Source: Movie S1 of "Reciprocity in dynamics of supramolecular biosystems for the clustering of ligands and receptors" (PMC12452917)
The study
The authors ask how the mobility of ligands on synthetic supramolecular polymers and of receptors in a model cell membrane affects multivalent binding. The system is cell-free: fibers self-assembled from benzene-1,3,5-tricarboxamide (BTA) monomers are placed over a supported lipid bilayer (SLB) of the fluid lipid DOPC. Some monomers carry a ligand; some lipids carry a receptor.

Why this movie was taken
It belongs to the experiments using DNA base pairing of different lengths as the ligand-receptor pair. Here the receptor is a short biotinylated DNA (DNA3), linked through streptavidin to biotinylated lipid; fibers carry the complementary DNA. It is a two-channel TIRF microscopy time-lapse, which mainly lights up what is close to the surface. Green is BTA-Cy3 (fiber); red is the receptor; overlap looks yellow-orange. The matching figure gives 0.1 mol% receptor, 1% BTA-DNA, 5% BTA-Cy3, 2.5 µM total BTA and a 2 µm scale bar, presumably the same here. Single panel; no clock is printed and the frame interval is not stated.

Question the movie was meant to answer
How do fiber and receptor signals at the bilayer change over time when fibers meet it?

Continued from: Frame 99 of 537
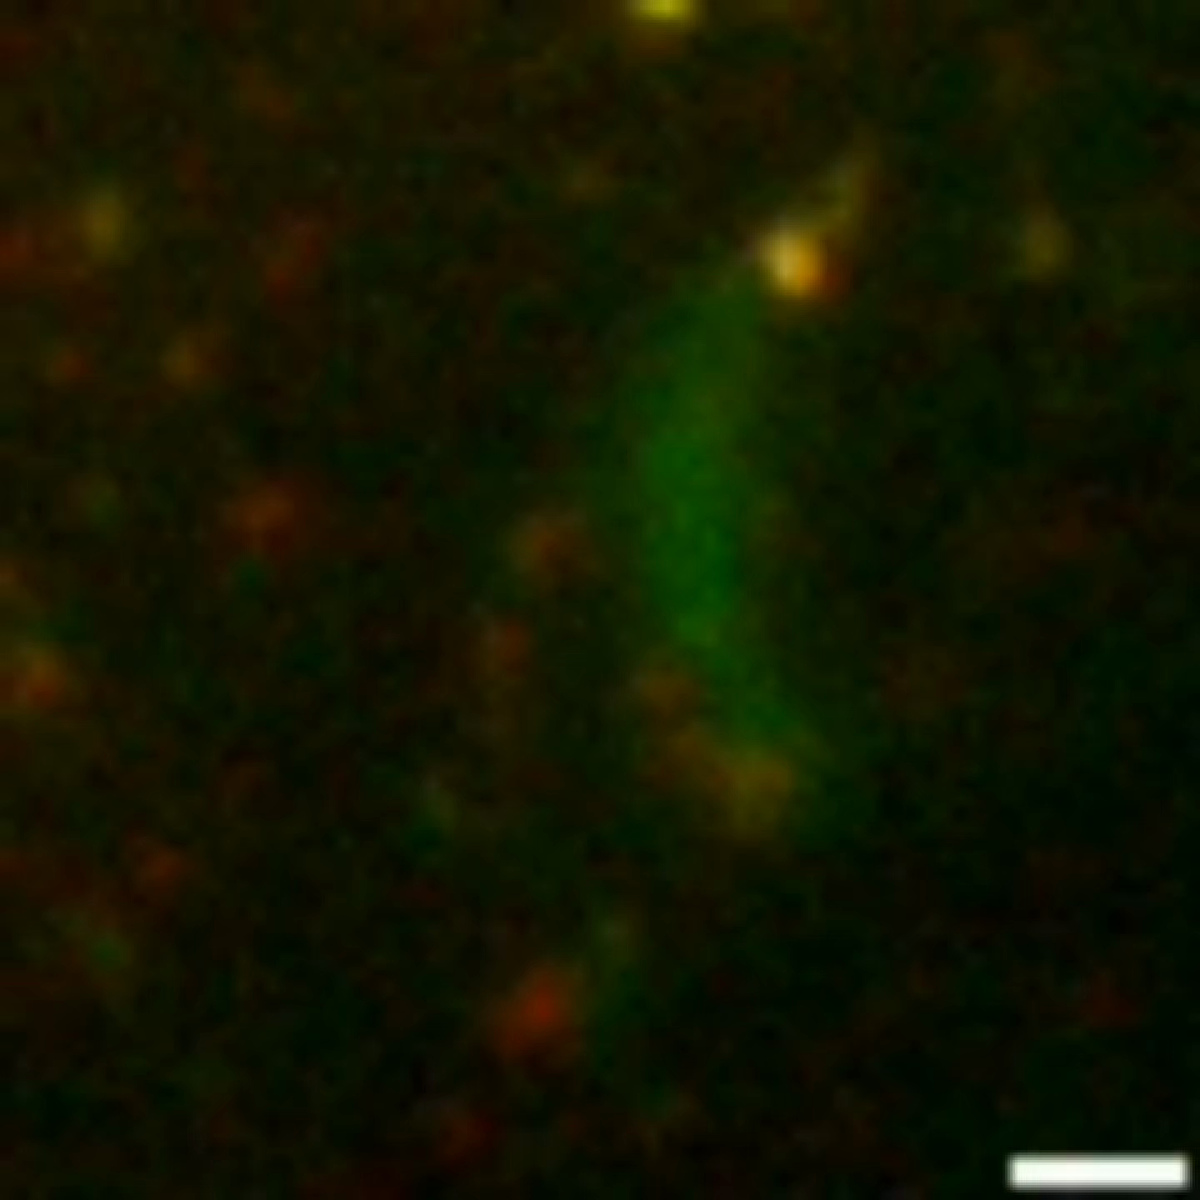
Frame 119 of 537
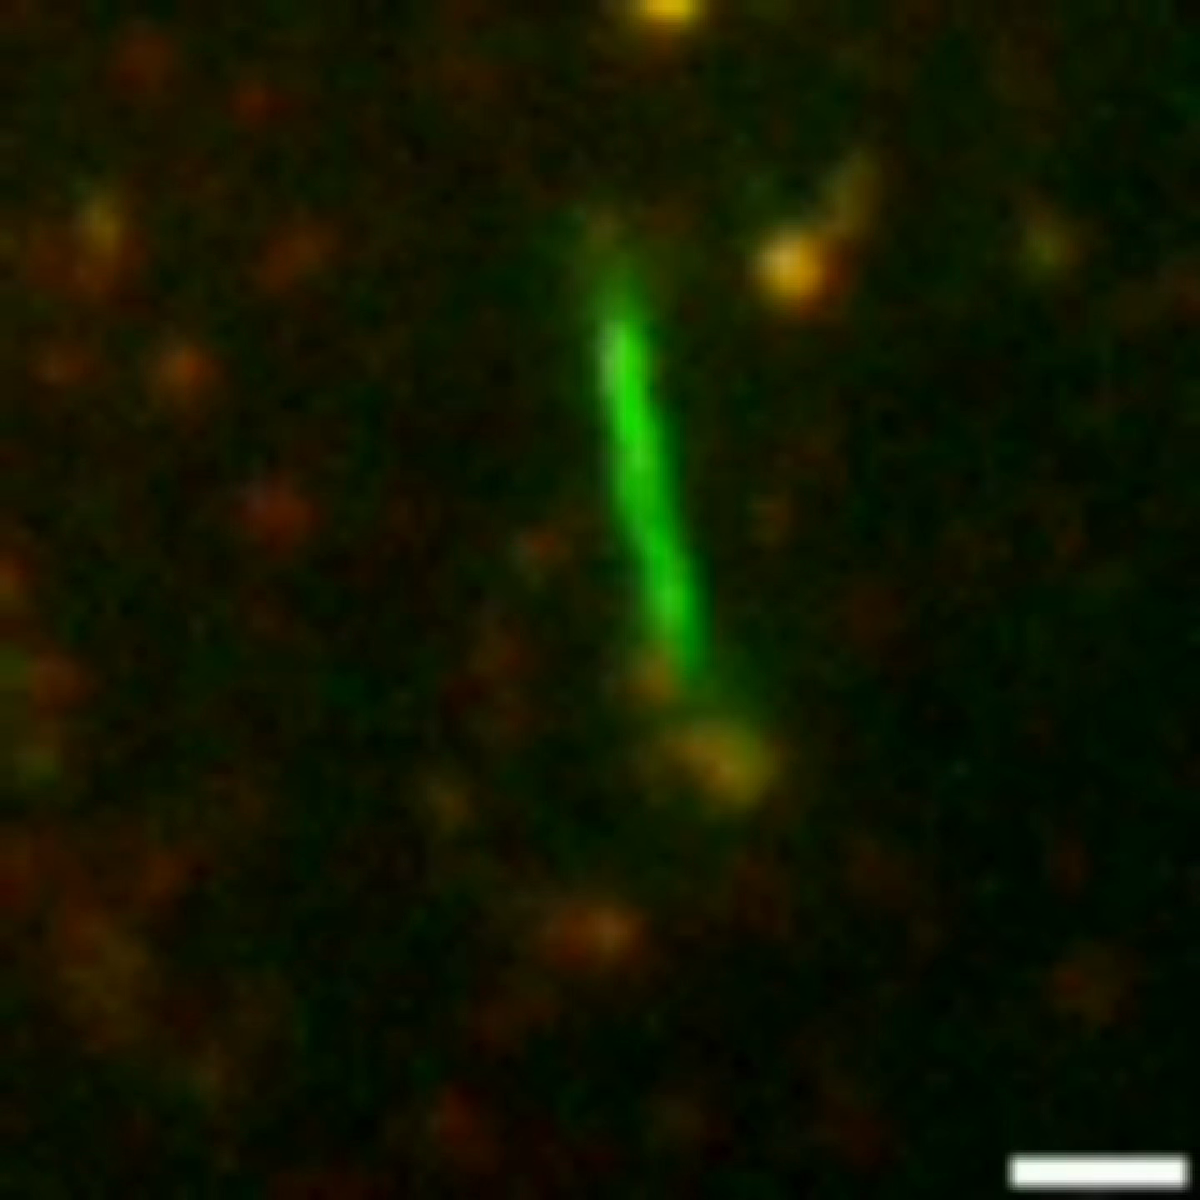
The long fiber lies down along the bilayer for the moment, after several partial contacts that did not hold. The half nearest the receptor patch sharpens and tilts, then nearly all of the fiber lifts back into haze. The opposite half next comes into focus with a kink, and finally about 4 µm lies as a bright, nearly straight line. This fits stretches of fiber landing and lifting while short duplexes form and break, although thermal bending towards the surface without pairing would look similar.

The end near the receptor patch stays there throughout, even when the rest lifts, and the patch's receptor signal roughly doubles, whereas the compact fiber spot gains only about a tenth. So a cluster that was there first now seems to be tethering the end and growing beneath it, as expected if mobile receptors diffuse in and pair. The other end moves clear of the compact fiber spot, so their earlier contact was probably overlap or a fleeting touch.

The line itself still shows almost no receptor signal. Along the fiber's length, close approach precedes any detectable recruitment; the compact spot remains receptor-rich.

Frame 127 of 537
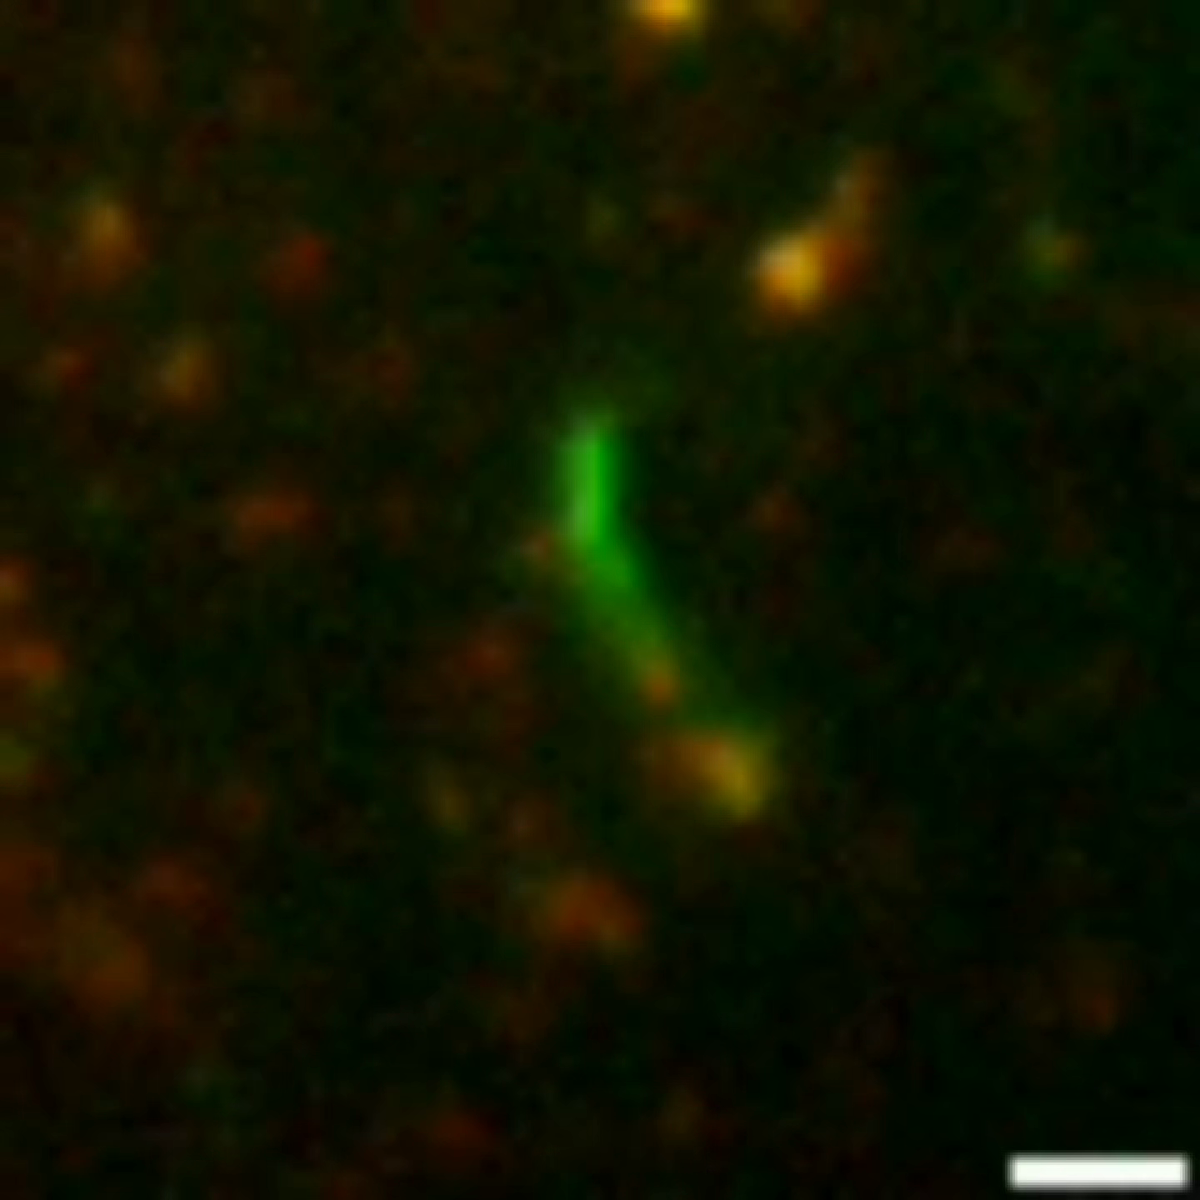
The long fiber keeps pivoting about its tethered end while the rest lands and peels away. The straight line first bows into an arc, then blurs and lifts almost entirely into haze. One frame later about 3 µm is back beside the membrane, and this stretch then bends, with its outer part now brighter than the part near the tether. The missing length has probably tilted out of the evanescent field rather than broken off. Bending this large and fast suggests thermal motion of a semiflexible polymer, with too few duplexes along its length to pin it.

The landed stretch runs through a small receptor-rich spot and continues, dimmer, to the larger receptor patch, where Cy3 marks the fiber's end. The small spot was already present before the fiber lay across it, so it may be a second site where the fiber can pair. Receptor along the rest of the line shows no lasting gain, so each contact there probably ends before enough mobile receptors and ligands pair to hold it. The compact fiber spot stays bound and receptor-rich.

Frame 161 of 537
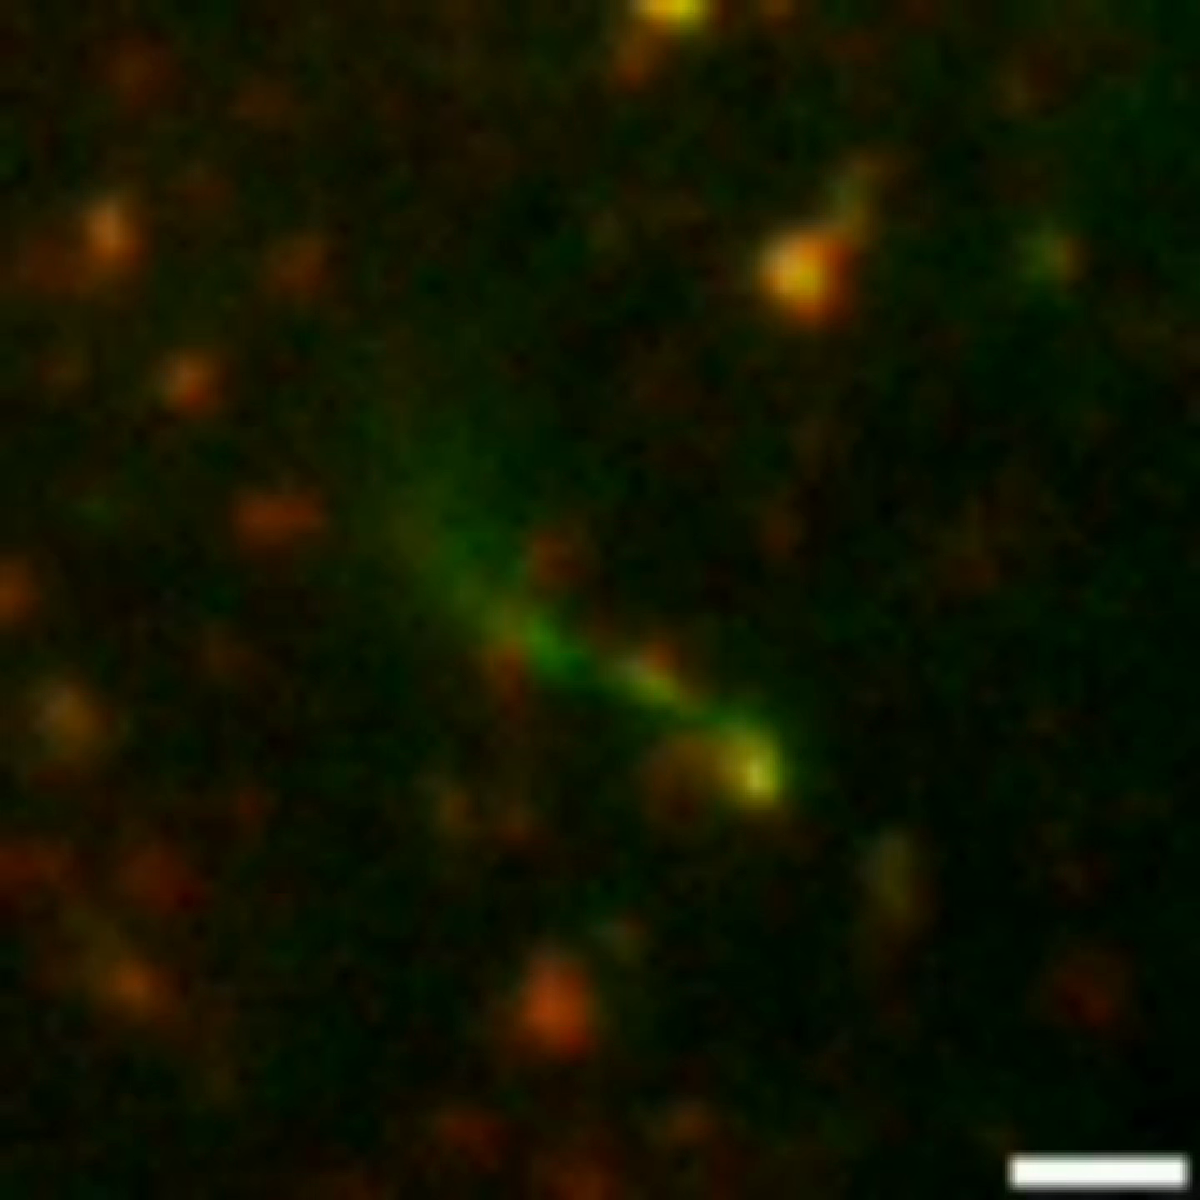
The long fiber now seems to be held at more than one point, and binding is probably spreading from its tethered end. Its outer half first lifts away, leaving about 1.5 µm near the tether. The end then brightens as a short curved cap against the larger receptor patch, and the stretch between them comes down. About 2.5 µm stays near the membrane in the later frames, while the outer part blurs and swings from a bend. A first contact would keep neighbouring ligands close to the bilayer, making further duplexes likelier.

Receptor spots now coincide with the end, a point partway along, and most recently the outer edge of the landed stretch, where the swinging fiber sweeps onto a spot that was already on the bilayer. The stretches between remain mostly Cy3. The fiber therefore appears to catch existing receptor clusters one after another; clusters offer many DNA3 strands at once, which suits short duplexes that hold only in number.

A nearby receptor cluster with little Cy3 shifts about 1 µm, suggesting that even clustered receptors can move in this bilayer. The compact fiber spot stays receptor-rich.

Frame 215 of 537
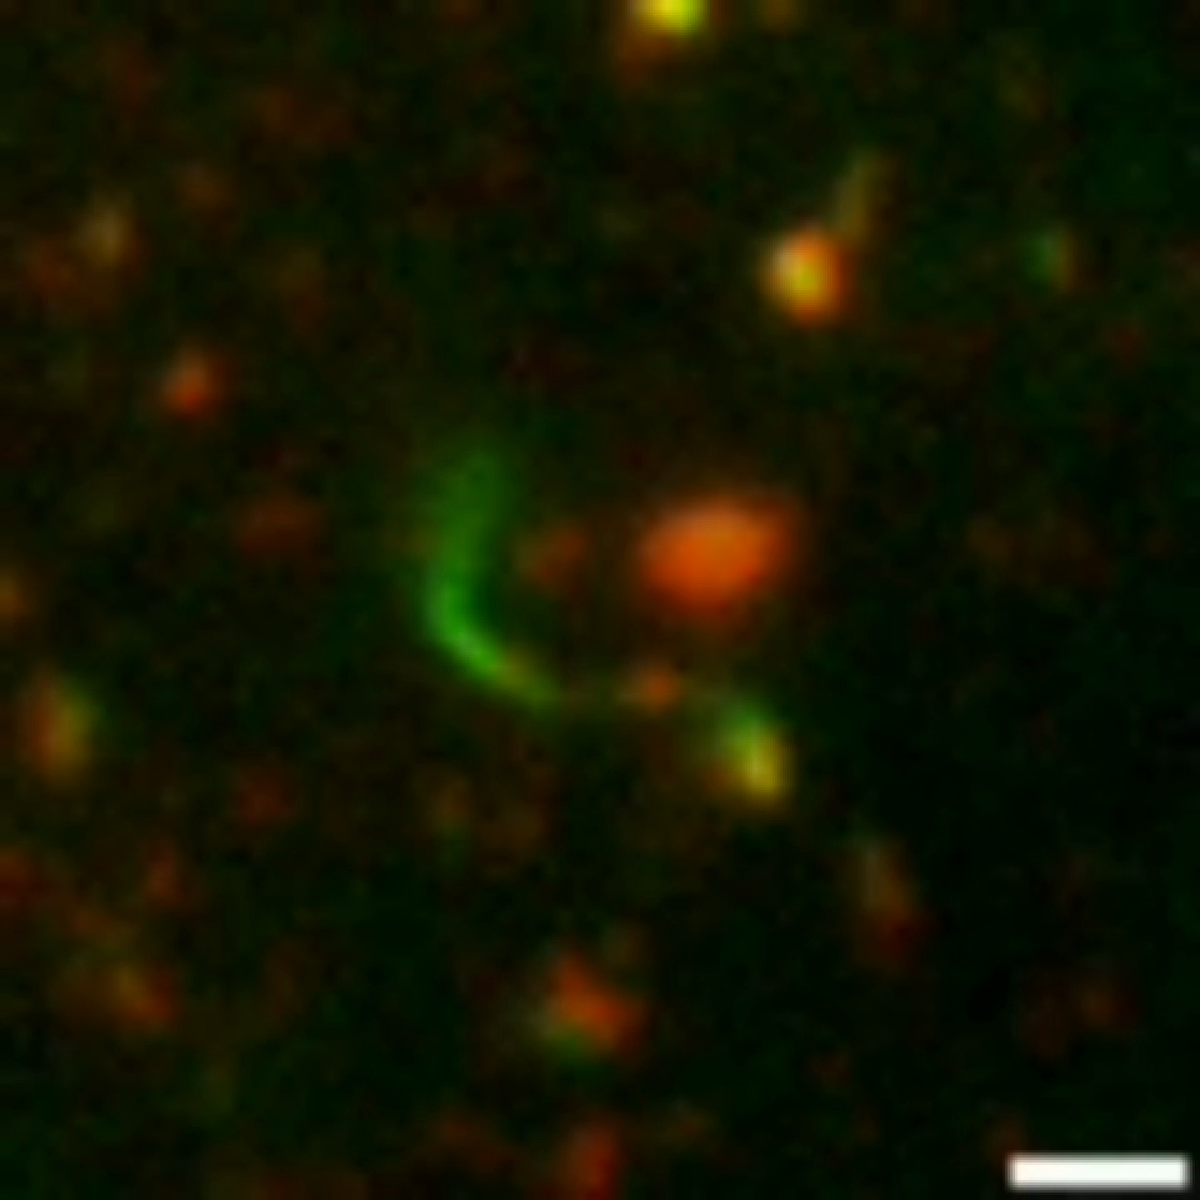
The long fiber is now pinned along its inner half, so binding has spread outward from its tethered end and held. Early in the interval the fiber bends into an S, and its inner stretch then keeps that course almost unchanged, unlike its earlier pivoting. A freely fluctuating polymer would not keep such a curve, so several contacts, probably groups of DNA3 duplexes, must hold it. The outer arm, beyond the bend, still sharpens and blurs as its tip moves in and out of the evanescent field.

As the S forms, a weak receptor line appears along the inner stretch, joining the end, the midpoint and the spot just before the bend, and then persists; the mobile arm shows none. The three spots were there before the fiber, but the line between them was not, so this is the clearest sign that settled contact recruits receptor. Cy3 along the stretch outward of the midpoint falls to about a third of its brightness when it lay there earlier. Lifting should not gather receptor; energy transfer is possible, yet the end holds most receptor and stays bright.

A receptor-rich body gathers from a haze over the midpoint into a patch about 1.4 µm wide beside the fiber. Its weak Cy3 is no more than bleed-through could give. It is probably a drifting vesicle or aggregate, not fiber-driven clustering.

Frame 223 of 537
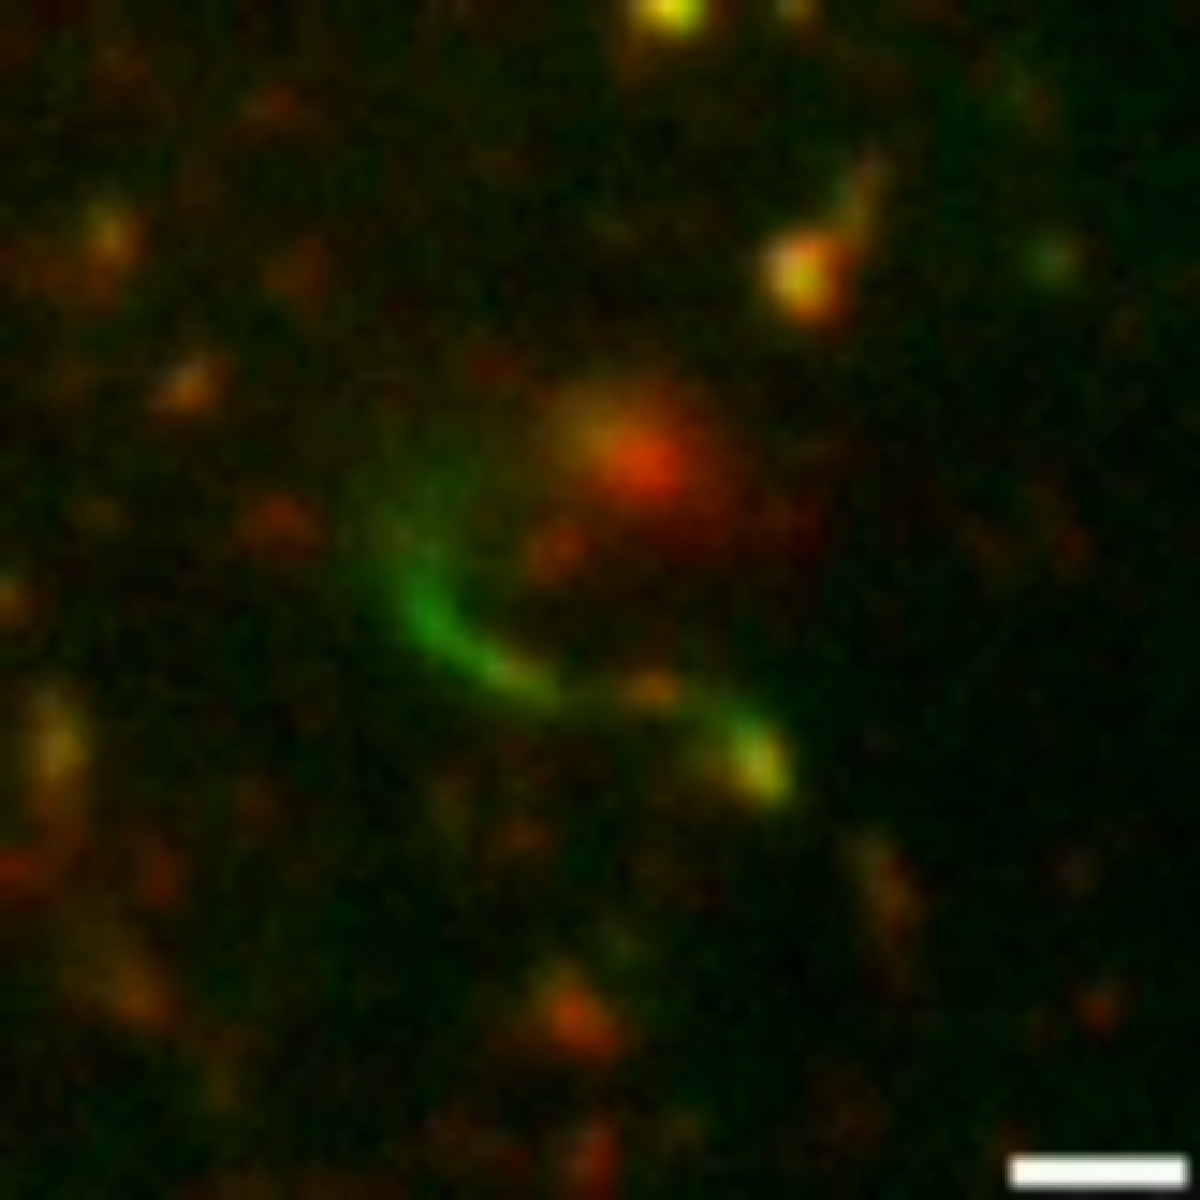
The long fiber's inner half stays captured while its outer arm remains free, so binding has held but not clearly spread. The receptor-marked end, midpoint and S-shaped course barely move, whereas beyond the bend the arm fades into haze, returns as a distinct curve, then blurs again. That reversible swing fits thermal motion in and out of the evanescent field, with too few duplexes to pin the arm. Receptor still reaches only the stretch leading to the bend, and its slight gain there is within flicker.

The receptor-rich body fades almost completely, then a similar one appears about 2 µm away, nearer the outer arm. If it is the same body, it is moving above the bilayer, which supports a loose vesicle or aggregate over a membrane-bound receptor cluster. It now shows a faint Cy3 edge: it may carry some fiber material, though dye bleed-through with motion between channel exposures could look similar. It leaves the fiber's contacts unchanged.

